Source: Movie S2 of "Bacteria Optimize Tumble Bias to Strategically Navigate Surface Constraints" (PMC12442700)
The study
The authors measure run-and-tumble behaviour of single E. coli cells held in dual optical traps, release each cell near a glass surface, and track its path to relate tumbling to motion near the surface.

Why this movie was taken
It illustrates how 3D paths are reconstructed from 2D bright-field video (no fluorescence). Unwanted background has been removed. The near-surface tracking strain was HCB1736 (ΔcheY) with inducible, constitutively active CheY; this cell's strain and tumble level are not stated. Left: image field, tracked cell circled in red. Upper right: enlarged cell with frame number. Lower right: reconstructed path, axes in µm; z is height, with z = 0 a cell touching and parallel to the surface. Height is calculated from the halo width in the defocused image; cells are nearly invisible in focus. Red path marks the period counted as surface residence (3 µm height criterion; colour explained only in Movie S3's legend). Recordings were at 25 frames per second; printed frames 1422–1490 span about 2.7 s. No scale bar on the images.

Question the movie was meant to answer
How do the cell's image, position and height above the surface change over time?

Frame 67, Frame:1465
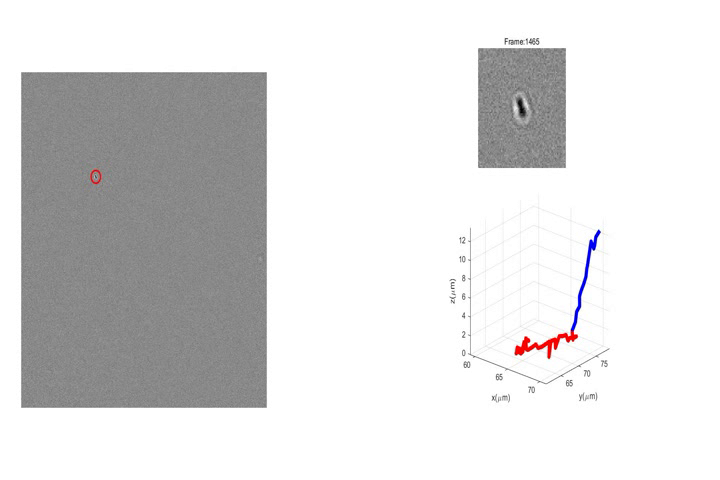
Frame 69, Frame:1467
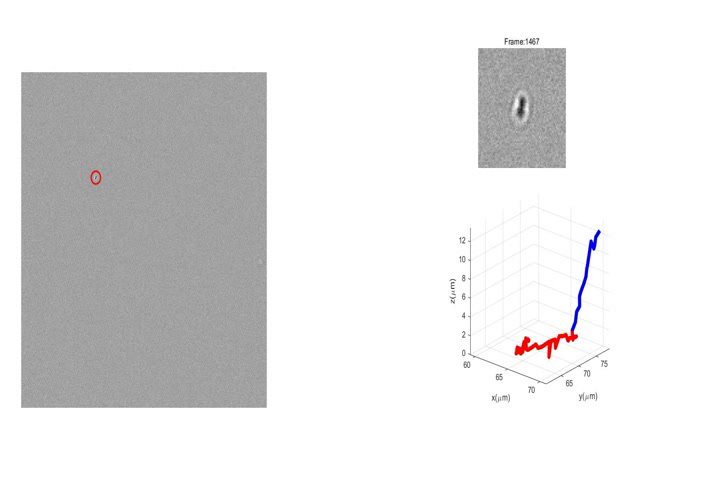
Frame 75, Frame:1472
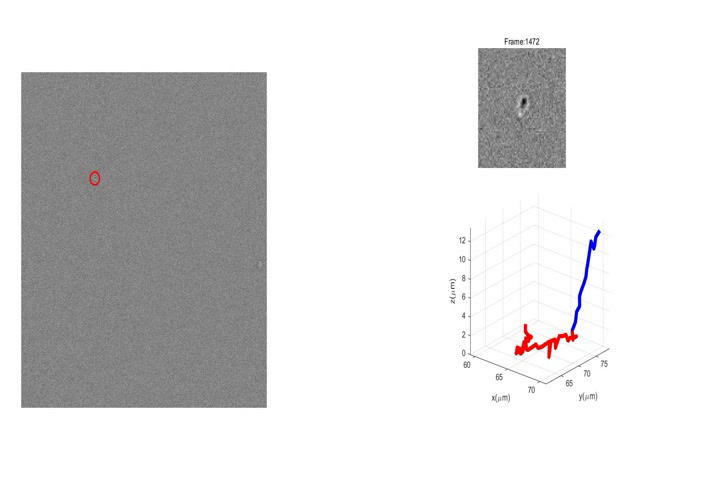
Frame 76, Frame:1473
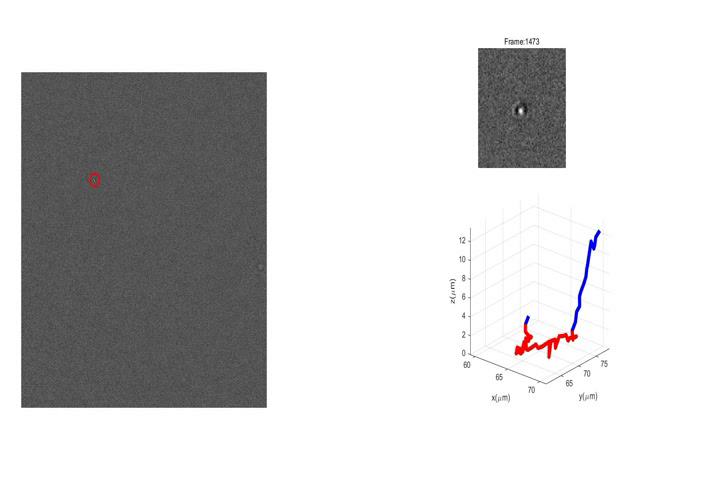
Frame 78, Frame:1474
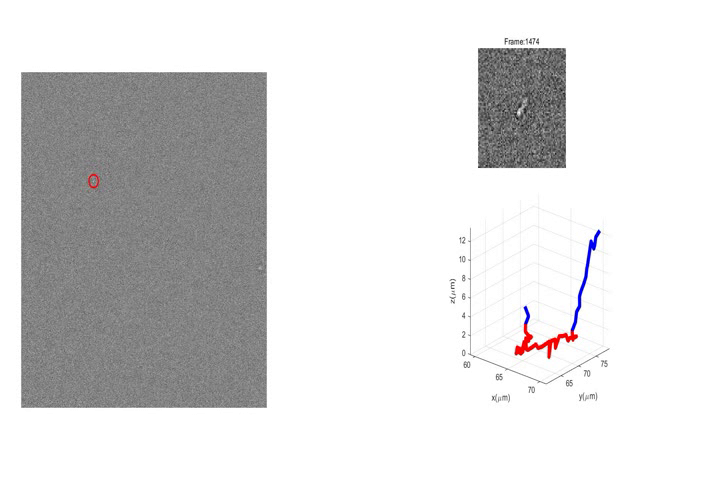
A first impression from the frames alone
Cell leaves the wall without a visible sharp turn, after a brief slowdown and a steady body swing. Seen: the sideways heading set at about 1459 stays similar, within about 20°, through departure at 1473 and the climb to about 12.4 µm. Just before leaving, sideways speed falls from about 11 to about 5 µm/s (1465-1472). The body swings steadily by roughly 60° (1468-1471), then becomes short with unlike poles (1472) and round (1473), as if pitching up. Established: hydrodynamics tends to hold swimmers at walls, and reorientation near solid surfaces is reported to be suppressed and confined to the surface plane (PMC5082759), so leaving is often linked to tumbles. Inference: a partial event, such as one filament leaving the bundle or a large wobble excursion, may pitch the body out of the plane while keeping its azimuth. Escape would then be neither a classic tumble nor pure diffusion. A small-angle tumble is the main rival.

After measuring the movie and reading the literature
Bacterium leaves glass after a probable ordinary tumble
One bacterium seems to leave the glass without turning mainly because its turn is upward: it nearly stops for about a sixth of a second, tips up and climbs away, which fits an ordinary tumble better than a new way of escaping, although the flagella cannot be seen.

What cannot be tested comes first. Flagella are invisible, 25 frames per second is too slow for the wobble test the authors use for tumbles, and this cell's tumble bias is not given. Everything about mechanism is inference from one departure of one cell.

The first reader proposed an escape that is neither tumble nor diffusion. The slowdown is real: sideways speed falls from 10.3 to 3.2 µm/s while height stays near 2 µm. It is not special to departure. Of two slow bouts on the surface, only one was followed by escape.

The sideways heading is similar before and after on average (-14° against -22 to -35°), then drifts to -70°. But the path turns upward: it climbs at 13 µm/s with 7.4 µm/s sideways. Allowing for the paper's 0.8 µm height error, the 3D turn is 37° (11–66) or 51° (28–77), depending on the stretch used. That fits published tumbles, averaging 57–68° in about 0.2 s with wide spread, and exceeds the 8° expected from diffusion during a run, but the lower bound does not exclude a small turn.

The body swing adds nothing decisive. Its size is ordinary, and its one-way pattern, though also seen in the earlier slow bout, does not differ significantly from faster stretches (5 of 12 against 12 of 16 reversals, p = 0.12). The body lies flat until 1471 and looks tilted at 1472. The authors interpolate height within 1 µm of focus, so the crossing itself is not measured.

Movie S3's single departure also slows sideways, to 3–4 µm/s, but it is rising at roughly 10 µm/s then, so it is not a second near-stop. Heading is again similar on average, after much wandering. Random upward tumbles would keep azimuth within 21° in 16–19% of cases, so two loose matches prove nothing.

The source paper already states that tumbles dominate escape, that one clockwise filament is enough, and that non-tumbling cells seldom leave. A one-filament event is therefore a tumble, not an alternative. I put an ordinary tumble at about 75%. Against it stand the wide error on the turn, the slow bout without escape, the wandering climb and S3's lack of a clear stop. The remaining open question is whether departures keep azimuth more often than chance.

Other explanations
1) Run-state reorientation and hydrodynamic release, about 10%. Expected rms turn in 0.2 s is 8° at the paper's run coefficient, 16° at 0.1 per s; medians measured are 37–51°, but the 95% range reaches 11°. For: height already drifts 0.8 to 1.9 µm before the slow frames (within error). Against: near-stop; non-tumbling cells seldom escape.

2) A special partial event that is not a tumble and holds azimuth, about 7%. For: average azimuth similar before and after in 2 of 2 departures. Against: for random upward tumbles 16–19% stay within 21° by chance; azimuth wanders in both. One filament leaving counts as a tumble in the paper.

3) Artefact as the full explanation, about 8%. For: interpolated height near focus. Against: lateral slowing is independent of height, and dark-to-bright reversal shows the cell passed focus.

4) Slowing is only projection of the climb: contributes here, unlikely alone because height is flat at 1465–1470; largely applies in S3.

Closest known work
Nearest: the source PMC12442700 (opened): tumble-driven escape in this system; individual departures not analysed.
PMC5082759 (opened): 3D tracking near a wall; tumble = slowdown plus sharp turn; without flow tumbles stay mostly wall-parallel. Differs: wild type, population statistics.
PMC12423643 (opened by keyword): E. coli and other tracks aligned on leaving a 5 µm layer, with departure angles. Differs: no speed or body tilt before departure in the passages read.
PMC8291660, PMC12173490 (opened by keyword): tumble angles, one-filament tumbles; bulk.
Junot et al. 2022 (PRL 128, 248101): cited in a check, searched for, not found, not read.
Left as new: only a single-cell illustration of a probable tumble-driven departure.

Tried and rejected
A line-tip fit lost the path tip on overlapping red segments from about 1456; heights there come from newly coloured pixels instead. A first body-angle measure including the halo gave aspect ratios near 1 and was replaced by the dark core (about 3); values after 1472 are unreliable. Body swing as a tumble signature was dropped (p = 0.12), and as a precursor (equal or larger swings elsewhere). S3 as a second near-stop was dropped after measuring its climb.

